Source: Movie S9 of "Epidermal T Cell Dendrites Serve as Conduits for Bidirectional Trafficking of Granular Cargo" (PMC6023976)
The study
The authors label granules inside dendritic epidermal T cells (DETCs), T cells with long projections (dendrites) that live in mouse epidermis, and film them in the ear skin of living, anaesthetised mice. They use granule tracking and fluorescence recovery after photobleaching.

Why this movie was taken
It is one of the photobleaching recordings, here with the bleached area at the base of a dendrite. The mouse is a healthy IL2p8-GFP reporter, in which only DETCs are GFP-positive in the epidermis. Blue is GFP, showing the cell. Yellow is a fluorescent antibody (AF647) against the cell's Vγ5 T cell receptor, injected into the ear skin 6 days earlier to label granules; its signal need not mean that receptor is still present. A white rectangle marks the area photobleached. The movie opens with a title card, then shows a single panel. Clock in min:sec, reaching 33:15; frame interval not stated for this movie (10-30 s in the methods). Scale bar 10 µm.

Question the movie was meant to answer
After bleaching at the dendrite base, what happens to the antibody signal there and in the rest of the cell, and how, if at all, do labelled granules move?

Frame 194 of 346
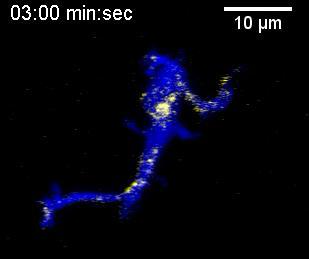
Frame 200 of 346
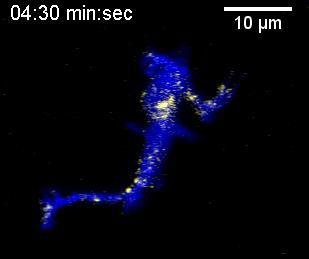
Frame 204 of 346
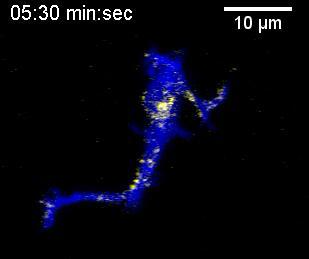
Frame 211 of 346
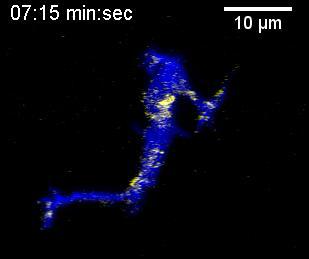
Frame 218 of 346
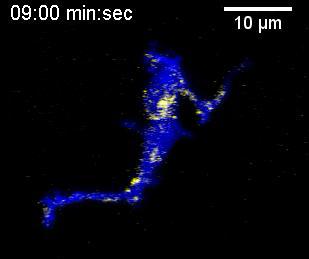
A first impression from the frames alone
Base refills slowly and in episodes from the body side, by small compartments rather than a single travelling granule. Seen: the GFP-filled base is nearly bare of anti-TCR label at 03:00. It rises a little by 09:00, gains a clear advance from the body between about 13:00 and 15:45, then pauses. The half away from the body fills only after about 20:00, and the gap is closed by about 26:00. The main cluster stays in place and repeatedly joins and separates from a base-facing band. Known: soluble or freely mobile membrane protein would cross about 3 µm within seconds to tens of seconds. Inference: the label is held in compartments, and the cluster releases small ones in bouts, so six-day-old internalised antibody is still in an exchangeable pool.

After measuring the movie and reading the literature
Bleached dendrite base refills slowly, from one side
In one skin T cell filmed in a living mouse, the bleached base of a long arm regained only about a quarter to a third of its label in half an hour, first and mostly on the cell-body side, with one clear step when a labelled band next to the body cluster shifted outward.

This rests on one cell and one bleached dendrite base. The cause was not tested: following label out of the cluster needs photoconversion and z-stacks. The one check available, mass balance, went against release: the cluster does not dim and the summed signal rises as the band advances.

What is seen is a slow, partial refill. After registration, the gap holds 9.5 grey levels at 3-4 min against 91 before bleaching, recovers 10% by 12.5 min and 32% by 27 min, then falls to 24%. GFP there is steady and drift is below a pixel. A whole-cell bleach in the paper gives no recovery, so the label most likely comes from the rest of the same cell.

It starts on the body side. At five thresholds the body-side front advances 9-11 px by 18 min while the far front moves 1-2 px, and the darkest point moves away from the body. A band beside the cluster brightens first (half-rise 12 min), the nearest gap third jumps at about 15 min, and the far third half-fills at 23 min.

The reader's 'episodes' shrink to one clear bout. Later steps exceed noise around a smooth curve, but a one-sided slow-spreading model with effective D near 0.15 µm2/min gives them as a moving front. That model is not complete: its error is over twice the noise estimate and it misses part of the first jump. 'Closed' holds only at low thresholds, and the cluster splits and merges about once.

Dendrite-side supply is not excluded late: signal there drops by an amount close to the gap's gain, and spots in the far third after 23 min cannot be assigned. One granule ran 3.5 µm toward the body at 20 min and stopped outside the gap, with a spot still there at 32.5 min.

The best reading is slow repopulation by granules from the body-side pool. Movement of whole granules is enough; exchange of content between them is untested.

The paper cites this movie for label entering from dendrite ends. In this cell the body cluster stays bright and its side leads, so the movie does not match that sentence. Figs 4, 5, S4 and S5 do not show this cell.

Elsewhere, 2 of 3 S8 cells recover patchily and a bleached S7 body end does not in about 30 min. No other base was bleached, so repetition is untestable. Resting vesicle clouds with occasional escape and stop-and-go cargo are known; this is one more case.

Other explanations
1. One shift of the cluster edge plus smooth slow one-sided spreading, so no repeated bouts. FOR: model follows all thirds; later steps are what a moving front gives. AGAINST: it misses part of the body-side jump and leaves error above noise. About 50% for the 'episodes'; compatible with the best explanation.
2. Tilt, shape change or unstacking of overlapping granules in the projection. FOR: only projections exist, total signal rises, cluster does not dim. AGAINST: GFP steady, drift under 1 px. About 20%; not excluded without z-stacks.
3. Refill from the dendrite side. FOR: one granule moves bodyward; dendrite signal drops; late far-third spots are unassigned. AGAINST: far front moves only 1-2 px by 18 min at five thresholds, darkest point moves away from the body, the granule stops outside, two-sided model fits worse. About 10% as main source; a late share is open.
4. Thresholding and contrast stretch in the authors' processing sharpening a smooth rise. Modelled hidden thresholds of 10 or 30 did not improve the best fit. About 10% for the main step, more for the far third.
5. Free soluble or membrane diffusion: far too slow for that, by established knowledge; not separately measured.

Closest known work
PMC6023976 (opened; nearest): same cells, label, slow partial recovery and two-way granule movement. Left as new: side and order of refill at one dendrite base, and the mismatch with the cited sentence.
PMC4930482 (opened, passages): late endosomes and lysosomes rest in a cloud near the nucleus, from which some vesicles escape. Differs: other cells, no bleached dendrite base, no six-day antibody.
PMC10645962 (opened, passages): stalls, jams and collective cargo movement. Differs: label-free tracking, no bleaching.
PMC12864862 (abstract only): perinuclear lysosomes less mobile than peripheral ones.
Nine searches found no report of one-sided refill at such a base; that is limited to openly licensed titles and abstracts.

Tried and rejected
Two-sided filling model: worse fit, over-fills the far third (22 vs 11 at 15 min). Hidden display threshold: no better fit. Mass balance for release from the cluster: failed. Bouts in S8: too short and patchy to judge, third cell shows no gain. First S7 measurement was spoiled by an overlaid arrow; redone with it masked: 5.9 to 2.9 grey levels, no recovery. S8 values include the drawn cell outline, so they are rough. Front position at one threshold was noisy (single-frame jump at 25.5 min), so it was repeated at five thresholds.

